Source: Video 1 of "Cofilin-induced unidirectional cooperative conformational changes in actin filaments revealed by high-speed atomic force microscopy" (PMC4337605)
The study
The authors use high-speed atomic force microscopy (HS-AFM) to film purified actin filaments lying on a positively charged lipid bilayer on mica, and ask how the actin-binding protein cofilin affects their structure. No cells are present.

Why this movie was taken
Single cofilin molecules are too small to see, so the authors fused human cofilin 1 to half of the Dictyostelium α-actinin rod ("cofilin-rod"). This movie tests how the fusion behaves on rabbit skeletal muscle actin filaments. Conditions: 300 nM cofilin-rod, His-tag removed, in F buffer with 1 mM ATP. Single panel. There is no fluorescent label: the colour scale shows surface height, 0–12 nm, brighter being taller. Imaged at 2 frames/s; intended playback 5 frames/s. No clock or scale bar is seen in the two frames checked, and the time of adding the protein relative to the first frame is not stated. Arrowheads were added by the authors: white marks places they assign to cofilin-rod; red and blue mark other filament positions they singled out.

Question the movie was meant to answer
Does cofilin-rod change the height, shape or integrity of actin filaments over time, and if so, where?

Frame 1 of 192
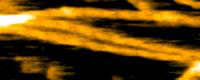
Purified actin filaments lie on a positively charged bilayer, which holds their acidic surfaces loosely enough for proteins to bind. Each filament is two strands of subunits wound in a helix, whose crossovers normally recur as height peaks about every 36 nm. In other work, cofilin binds between neighbouring subunits, preferring ADP-actin, and overtwists the helix. Binding spreads cooperatively into clusters, and filaments often sever near cluster boundaries. The α-actinin rod adds bulk to cofilin, so this movie can test whether bound fusion protein is visible and whether filaments become taller, change shape or break there.

The long filaments are now largely intact: two run closely side by side and another diverges from them, all without an obvious gap and mostly of similar height. A much taller body sits where they converge, at or beyond the top of the 12 nm scale. It could be a cofilin-rod cluster, overlapping filaments or an aggregate, and one frame cannot decide. Modestly raised spots on the diverging filament could be bound protein or helical crossovers. Low, streaky patches on the bilayer are probably loosely held protein or short filament pieces. Because the time of protein addition is unknown, this is a starting point rather than a cofilin-free baseline.

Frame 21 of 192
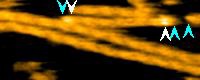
The diverging filament has been cut at two places, each just beside a raised spot that the authors assign to cofilin-rod. The cut positions carry their blue marks, which in the companion severing movies denote a bare half helix next to a cofilin cluster. Both spots held their positions over about 10 s while flickering in height, the one farther from the tall body being only slightly taller in the later scans. Their fixed places favour bound protein over helical crossovers, which should recur regularly. The filament stayed continuous until an abrupt change at about 9 s: the stretch leading to the tall body was lost within about one scan, and a clear gap opened beyond the other spot by 10 s. The freed segment, still carrying both spots, shifted toward the paired filaments.

Fracture beside the bound protein fits severing where cofilin-twisted and bare helix meet and strain concentrates. The tall body vanished at the same moment, so its detachment may have pulled on the filament, and tip force could have helped. It left the pair unbroken, which argues for a detachable mass rather than simple overlap of those filaments. Another strand now lies beside the freed segment, its origin unclear.

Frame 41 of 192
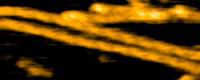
The severed filament is now behaving as mobile fragments whose ends meet and part, while raised material builds up near those ends. The gap closed within one 0.5 s scan, leaving a low junction that lasted about 1.5 s between two places the authors soon assign to cofilin-rod. It reopened at about 12 s at that junction, stayed open for about 2 s, then closed by 14 s and remained at least thinly bridged. The authors' mark changes from blue to red here; in the companion movies red denotes a break between decorated half helices. Contact between loosely held ends could explain the cycle as well as re-annealing and a second cut, since AFM height cannot show whether subunits bonded. At the reopening, the tall spot at the cut end came to lie about a tenth nearer the segment's other spot, so the end may have recoiled or lost a short piece.

By the end, two tall spots sit close together near the cut end, and others cap the facing fragment and the neighbouring strand. Their persistence suggests cofilin-rod clusters there, although overlapping ends would also add height. The spot beside the pair only flickers in height.

The pair remains continuous and evenly low despite sharing the same solution. Uneven, cooperative binding would explain that contrast, and it weakens the idea that tip force alone breaks filaments here.

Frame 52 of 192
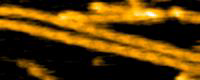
The cofilin-rod-bearing ends stay close together without settling into a stable joint. Over about 5.5 s the junction narrows to a low neck, fills in, and narrows again at least twice, changing within 0.5–1 s, and it ends as a thin, low bridge. A repaired helix should hold a steadier height, so this looks more like loosely held ends brushing together than lasting re-annealing, though a weak, strained bridge could look the same.

The mass near the cut end persists and often reaches the top of the height scale, sometimes as two peaks and sometimes as one elongated peak. That fits a stable cofilin-rod cluster whose flexible rods move, but its height fluctuates too much to show steady recruitment. The spot capping the facing fragment rises and falls without leaving, probably because the end moves or its rods reorient.

No new break appears, and the pair stays continuous and low, so binding and damage remain local.

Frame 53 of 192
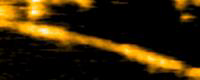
The system is now almost certainly being seen in a different field or a later recording, so the disappearance of the pair is not a severing event. Within a nominal 0.5 s, both long filaments, the cut ends and their cofilin-rod masses are all replaced by a different layout, too complete a change for filaments to disassemble or drift. The fate of the earlier junction is therefore unknown.

The filament now in view is uneven along its length: two broad, taller stretches with peaks near the top of the height scale flank a thinner, lower stretch. This is what clustered cofilin-rod separated by barer actin would look like, and small side projections from the taller parts may be rods. A second filament lying alongside could also thicken them. Just past the farther tall stretch, the filament dips to a narrow notch, a possible cut at a cluster edge, but its formation was not seen. Short, tall pieces nearby may be fragments.

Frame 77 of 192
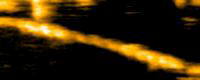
The two taller stretches behave as stable cofilin-rod clusters on an intact filament. Over about 12 s they keep their lengths and edges, and the thinner stretch between them neither fills in nor breaks. Binding here has probably reached a slow phase, and a boundary between decorated and barer actin can survive for many seconds without severing.

Within the clusters, the peaks flicker from scan to scan, probably as flexible rods move under the tip, but averaged over time they keep fixed places. In the farther cluster they lie about a quarter closer together than the crossovers of the thinner stretch on the same filament; the nearer cluster has too few peaks to judge well. Cofilin is known to shorten the half helix by about 25% (PMC11296705), so height and helix here both point to decorated actin, and a second filament lying alongside becomes less likely. If the thinner stretch has the usual 36 nm repeat, the farther cluster's is about 27 nm.

A small side projection stays on the farther cluster, as a protruding rod or attached piece would. The notch beyond that cluster varies and is sometimes bridged, but never widens into a lasting gap, which weakens my reading of it as a completed cut.

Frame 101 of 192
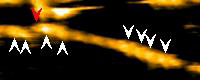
The filament has now severed at the nearer cofilin-rod cluster, at the place the authors single out with the red arrowhead. It stayed continuous for about 11.5 s, then parted within one 0.5 s scan. The two ends have sidestepped each other, and the end away from the thin stretch is blurred, as a loose, moving end would be, so this is more than a dip in height.

The cut falls between sites assigned to cofilin-rod, leaving two on each side, rather than at the visible border with the thinner stretch, which stays whole. One of those sites, on the far side of the cut, is first marked only about 3 s before the break. A small bare gap or imperfectly matched twist inside the cluster could concentrate strain there, but individual subunits are not resolved.

Mobile material had also been working at this spot. From about 43 to 46.5 s a short strand lay against the cluster, then it left and a tall streaked body hovered beside the future cut until the break. The cluster looked tallest while the strand was docked and only slightly lower afterwards, so rod loss is not shown, and mechanical pulling remains possible. The farther cluster persists, so occupancy alone does not set when severing happens.

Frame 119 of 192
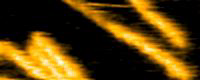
The cut at the nearer cluster proved lasting, and the filament lost more of its end. Within about 1.5 s the opposite fragment left its place, as did a short terminal piece carrying one cofilin-rod site, so the authors' red mark moved inward. Streaks nearby suggest loosely held fragments. For the next 6 s or so the new end stayed put and kept its raised cap, so this end shows no visible disassembly, and the thin stretch remained whole.

Beyond the farther cluster, the notch opened into a clear gap, then became a continuous bridge for the last seconds of that view. That reverses my earlier doubt about a cut there: separate ends probably met, though height cannot distinguish contact from re-annealing.

The layout now changes completely between sampled moments, so this is almost certainly another field or recording. One filament rises from a low stretch to a taller, many-peaked one, possibly a cofilin-rod cluster; others lie tightly side by side, so overlap could also add bulk.

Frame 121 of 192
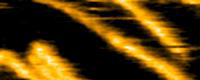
The long filament is holding a steady border between its low stretch and its taller, many-peaked stretch. Over this nominal 1 s all the filaments slide together at first, as drift would produce. Once that is allowed for, the border has not moved and the filament stays continuous. If the taller stretch is a cofilin-rod cluster, it neither spreads nor cuts at its edge here. Its peaks separate more clearly and then partly merge, more likely from flexible rods moving than from new binding.

The neighbouring filament's free end becomes ragged, with a single-scan-line gap, probably because the end is loosely held; that is too brief to call severing. Thin links between the two filaments change position in each image, so they look like mobile fragments or protein swept by the tip, not stable cross-links. The tightly packed filaments remain together.

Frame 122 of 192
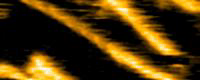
The neighbouring filament's tip is probably swinging loose during the scan rather than being cut off. All the filaments slide together again, as drift would produce. Once that is allowed for, the gap lies near the same place by the free end as the earlier single-line one, but it is wider, with only a small, lower piece beyond. The edge where the filament stops runs straight along the scan direction instead of being rounded like a real end, which is what a tip swept aside between scan lines would leave. Tall peaks lie just behind it, so a break beside bound cofilin-rod cannot be excluded from one 0.5 s image, but severing is not established.

The long filament stays whole, and the border of its taller stretch holds. Its peaks rearrange without clear spreading, as moving rods might produce. The thin link between the filaments has gone, which supports mobile material rather than a cross-link.

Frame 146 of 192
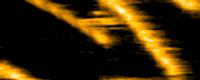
The long filament has severed inside its raised stretch, a short way in from the border with the low stretch. It stayed whole for about 7 s, then parted within one 0.5 s scan, at about 67.5–68 s. Before the break, averaged over several scans, the peaks of the raised stretch lay roughly a third closer together than the crossovers of the low stretch, as cofilin's tightening of the helix predicts, so overlap alone is unlikely. The authors' marks put the cut between two pairs of cofilin-rod sites, one of them singled out near the border only about 1.5 s earlier, so decoration may have been edging outward. A small bare or mismatched patch may have concentrated the strain, though subunits are not resolved.

The freed end swung across to the neighbouring filament and returned near its old line within about 1.5 s. At about 70 s it then lost a short piece in one scan, about as long as one shortened half helix, and one of its two assigned sites went with it. After that its length held. The other fragment left its place, showing how loosely the bilayer holds cut pieces.

For one scan, at 71 s, a tall body lay along the low stretch behind the cut end; before and after it, streaks filled the space toward the neighbour, as mobile material would leave. The neighbour's end gaps, rejoins and again looks continuous, so it is a flexing, loosely held end.

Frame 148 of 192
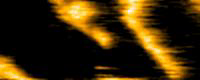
A mobile piece of material has come back to the low stretch of the severed filament. Within one 0.5 s scan, a tall, elongated body lies along this otherwise even, low stretch, at the same distance behind the cut end as in its single-scan visit about 2 s earlier, and by the next scan it is more compact and rounder. The streaks that had joined the two filaments here largely disappear as it arrives, which suggests that the streaks and the body are the same loose material, perhaps a fragment carrying cofilin-rod, swinging free and then lying down. Returning to one place suggests that it is hinged there. Cofilin-rod binding molecule by molecule would be expected to build up more gradually, so a new cluster growing is unlikely.

The cut end briefly looks ragged, then regains its raised cap in the same place. It has therefore flexed without visibly losing subunits, and its remaining cofilin-rod probably stayed bound. The neighbouring filament remains continuous; its upper part shifts together with the severed filament's, so that apparent bend is probably drift during the scan.

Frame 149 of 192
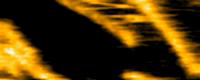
The tall body has lifted off the low stretch of the severed filament within one 0.5 s scan, so it is not a firmly bound cofilin-rod cluster. All the filaments shift together in one large jump, as drift or a repositioned scan would produce. Once that is allowed for, the stretch where the body lay is again low and fairly even, and streaks once more span the space between this filament and its neighbour. This repeats the earlier exchange between body and streaks, and fits one loose or hinged piece, perhaps an actin fragment carrying cofilin-rod, being swept about by the tip.

The cut end keeps its place relative to the neighbour, so it shows no further shortening, but its raised cap is now hardly distinct. Cofilin-rod may have dissociated, or its rods may have reoriented; one scan cannot separate these. The neighbour remains continuous. The shift also brings more of the tightly packed filaments into view; their broad, many-peaked region could be overlap, bound cofilin-rod or both, and is not evidence of growth.

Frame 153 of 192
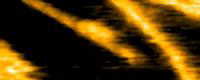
The mobile body has returned to the severed filament, and this time it has stayed. Within 0.5 s, a bulky mass again lies a short way behind the cut end, and the streaks that had spanned the space to the neighbouring filament largely vanish. Over the next 1.5 s, while all the filaments drift together, it keeps roughly the same distance from that end, which is also the distance of its two earlier visits.

It bulges toward the neighbour while the filament's far edge runs on smoothly, as a short actin fragment or cofilin-rod aggregate held alongside would. It shows sometimes two peaks and sometimes one, without steady growth, so gradual recruitment of cofilin-rod remains unlikely. A third arrival at one place is hard to explain by chance collisions and suggests a flexible attachment there, perhaps through bound cofilin-rod, though what it is made of cannot be seen.

The cut end frays between scans and its raised cap does not clearly return, but it shows no clear shortening. The neighbour remains continuous.

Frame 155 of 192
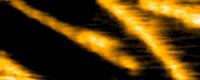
The severed filament is keeping its bulky passenger, and its cut end is holding together. Over this 1 s all the filaments slide together again, as drift would produce. Once that is allowed for, the mass stays close behind the cut end, still bulging toward the neighbouring filament. This supports a lasting but flexible attachment of an actin fragment or a cofilin-rod aggregate. Its two peaks draw together into one taller, elongated crest, more likely because its parts reorient than because cofilin-rod is being added, since its overall extent hardly changes.

The end looks forked in one scan, then fuller and rounder in the next, with a faint scrap just beyond. That partial return of the raised cap weakens my suggestion that cofilin-rod had dissociated there, and flexing of the loosely held tip or moving rods is now more likely. The filament shows no clear shortening, and no new cut appears in it or in the neighbour.

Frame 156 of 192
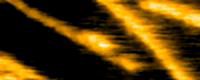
The severed filament still carries its bulky passenger, and the mass's single elongated crest has split back into two peaks, the one nearer the cut end reaching the top of the height scale. Because this split reverses within 0.5 s with little change in overall extent, it supports parts of the attached fragment or cofilin-rod aggregate reorienting, rather than new cofilin-rod binding.

The cut end is ragged again, with a fuzzy spur toward the neighbouring filament, but it lies at nearly the same place. Its rounder cap in the previous scan was therefore probably one position of a flexing tip or mobile rods, and subunit loss is still not evident. The stretch joining it to the mass looks slimmer but remains continuous, so this is not a new cut.

The neighbour stays whole. The tightly packed filaments' edge moves slightly farther into view while the severed filament hardly moves, which could be uneven drift during the scan or a small local shift, not growth.

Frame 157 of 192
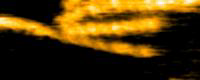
The layout now belongs almost certainly to another field or recording: within a nominal 0.5 s the severed filament, its passenger and its neighbour are all replaced, too complete a change for drift or disassembly. The severed filament's later fate is therefore unknown.

In this field, several filaments meet at a broad, uneven junction. One enters along a fairly smooth path, dips to a lower, narrower stretch just before the junction, and appears to run on along its outer edge to a free end. A second filament leaves the junction beside it and also stops short, and a thicker, many-peaked strand or bundle runs alongside. Both free ends are blunt and slightly streaked, as loosely held ends would be. They could be cofilin cuts, but no break was seen, so they could equally be original ends.

The tall, irregular peaks may include bound cofilin-rod, yet overlapping filaments would add similar bulk. The low stretch before the junction, possibly barer actin, is still continuous.

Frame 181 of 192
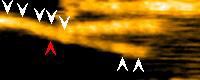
The filament entering the junction stays whole for these 12 s, even though the authors now assign five cofilin-rod sites along it and two near its apparent free end. Its narrow stretch fluctuates without a lasting gap until about 87 s, when it becomes clearly taller within a scan or so and stays that way to the end of the interval. That could mean cofilin-rod filling in, or neighbouring material pressing closer; height cannot tell, although so quick a step suits a shift of material at least as well as gradual binding. Because some assigned sites lie here, my reading of this stretch as barer actin now looks doubtful. The authors also single it out in red, as at earlier cuts, but no break is visible yet.

Beyond the junction, a lower stretch still separates it from the two raised sites, so decoration shows no clear spread. The outer free end fluctuates by a small amount, so any shortening is slight. The material linking the junction to the thick strand opens, shifts and re-forms, probably as a loosely held fragment. More streaks beyond the free ends suggest mobile protein or fragments.

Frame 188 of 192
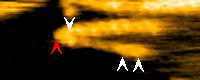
The filament entering the junction has now severed at the place singled out in red, within its narrow stretch. It stayed continuous for about 3 s, shifting slightly sideways and bending more sharply at the junction, then parted within one 0.5 s scan. The whole incoming stretch left its place at once, too fast for subunit-by-subunit disassembly, so it probably swung or slid away; streaked strands farther off, some already present one scan earlier, may include it.

The cut separates four sites assigned to cofilin-rod from the fifth, which stays beside the new blunt end. As in the earlier fields, breakage falls among decorated sites, perhaps at a small bare or mismatched patch where altered twist concentrates strain. The junction may have anchored one side, so bending there, and pulling by the newly arrived strand or the tip, could have helped.

The lower stretch beyond the junction and the two outer raised sites persist, so the cut was local and decoration shows no spread there.

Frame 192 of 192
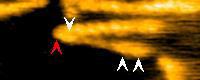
The cut at the junction has lasted through these final 2 s, with no sign of rejoining. The new end stays blunt and keeps its position, with the assigned cofilin-rod site beside it, so it shows no visible disassembly or loss of bound protein. The low stretch beyond the junction also remains continuous, and the two outer raised sites neither spread nor cut.

Loose material is what changes. A tall body appears bent off the second filament's free end for one 0.5 s scan. That end then returns to its former place, while another tall body appears just beyond the outer free end. This could be one actin fragment or cofilin-rod aggregate hopping between ends, although two visitors are equally possible, and such a brief extension is too fast to read as polymerisation.

Across the gap, the streaked strands settle into a steadier, thicker strand. The severed incoming stretch may have come to rest there, but its identity cannot be traced.

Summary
Actin filaments are two-stranded helices. In other work, cofilin binds them cooperatively, shortens each half helix by about 25% (PMC11296705) and promotes severing near boundaries with bare actin (PMC7961102). Cofilin-rod adds bulk meant to make binding visible in height.

The movie probably joins four fields, so its times (frame rate only) do not trace one continuous reaction. In the first, by 10 s, a filament broke beside two raised sites assigned to cofilin-rod; its ends then met and parted until 25.5 s, while paired filaments survived. In the second, taller stretches held their borders for over 20 s before one broke at about 50 s. In the third (59–77.5 s), a filament broke inside its raised stretch at about 68 s, and from 71 s a bulky body came and went behind the cut end before staying. In the fourth, a filament parted among assigned sites at about 93 s and stayed cut to the end, 95.5 s. Breaks were abrupt, mostly within one 0.5 s scan. Many pieces then moved. Two new ends lost one short piece each soon after the cut (second and third fields), but none shortened steadily.

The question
The movie largely answers it. Integrity changes most clearly: filaments break in every field, beside or between assigned cofilin-rod sites (frames 21, 101, 137, 188), and the last cut persists to frame 192. Height is greater in raised spots and stretches (frames 41, 77). Shape changes too: averaged over time, the peaks in a raised stretch lie about a quarter (second field) to a third (third field) closer together than the crossovers of the low stretch on the same filament, as a cofilin-tightened helix should. This comparison needs no scale bar and makes overlap alone an unlikely explanation, though the exact shortening is uncertain.

Cofilin-rod as the cause of breakage is plausible but not proven by this movie alone, which has no untreated control and no stated time of addition. The paper's companion movies help: filaments without cofilin showed no evident break while loose pieces slid past them, and single cofilin-rod molecules bound for many seconds without a cut. Those runs differ in fields and conditions, so pulling by the tip or by mobile material, seen beside the cut at frames 87–101, may still contribute. Sites depend on the authors' assignments.

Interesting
1. Raised stretches kept their visible borders for seconds, yet two filaments broke inside such stretches (frames 101, 137). A companion movie of ordinary cofilin also shows a cut between two decorated half helices, so the rod is probably not the reason. Small bare gaps or mismatched twist within clusters could be the weak points. Fairly sure of the locations, unsure of the mechanism. Test: higher-resolution HS-AFM mapping of occupancy and half-helix length before each cut, at several tip forces.

2. Cut ends repeatedly met and parted (frames 21–52), and a notch, fully open at about 54–55 s, was bridged again by 55.5 s. This could be contact or transient re-annealing. Sure of the apparent closures, unsure of bonding. Test: join differently labelled fragments in TIRF microscopy and apply gentle flow, with and without cofilin-rod.

3. A bulky body lay down behind a cut end three times, always at about the same distance from it, and streaks took its place when it was absent (frames 143–156). That fits one fragment hinged there, perhaps tethered by cofilin-rod, though tip sweeping or bilayer trapping is possible. Fairly sure of the returns, unsure of its identity. Test: compare untagged cofilin, rod alone and cofilin-rod, using labelled actin fragments.

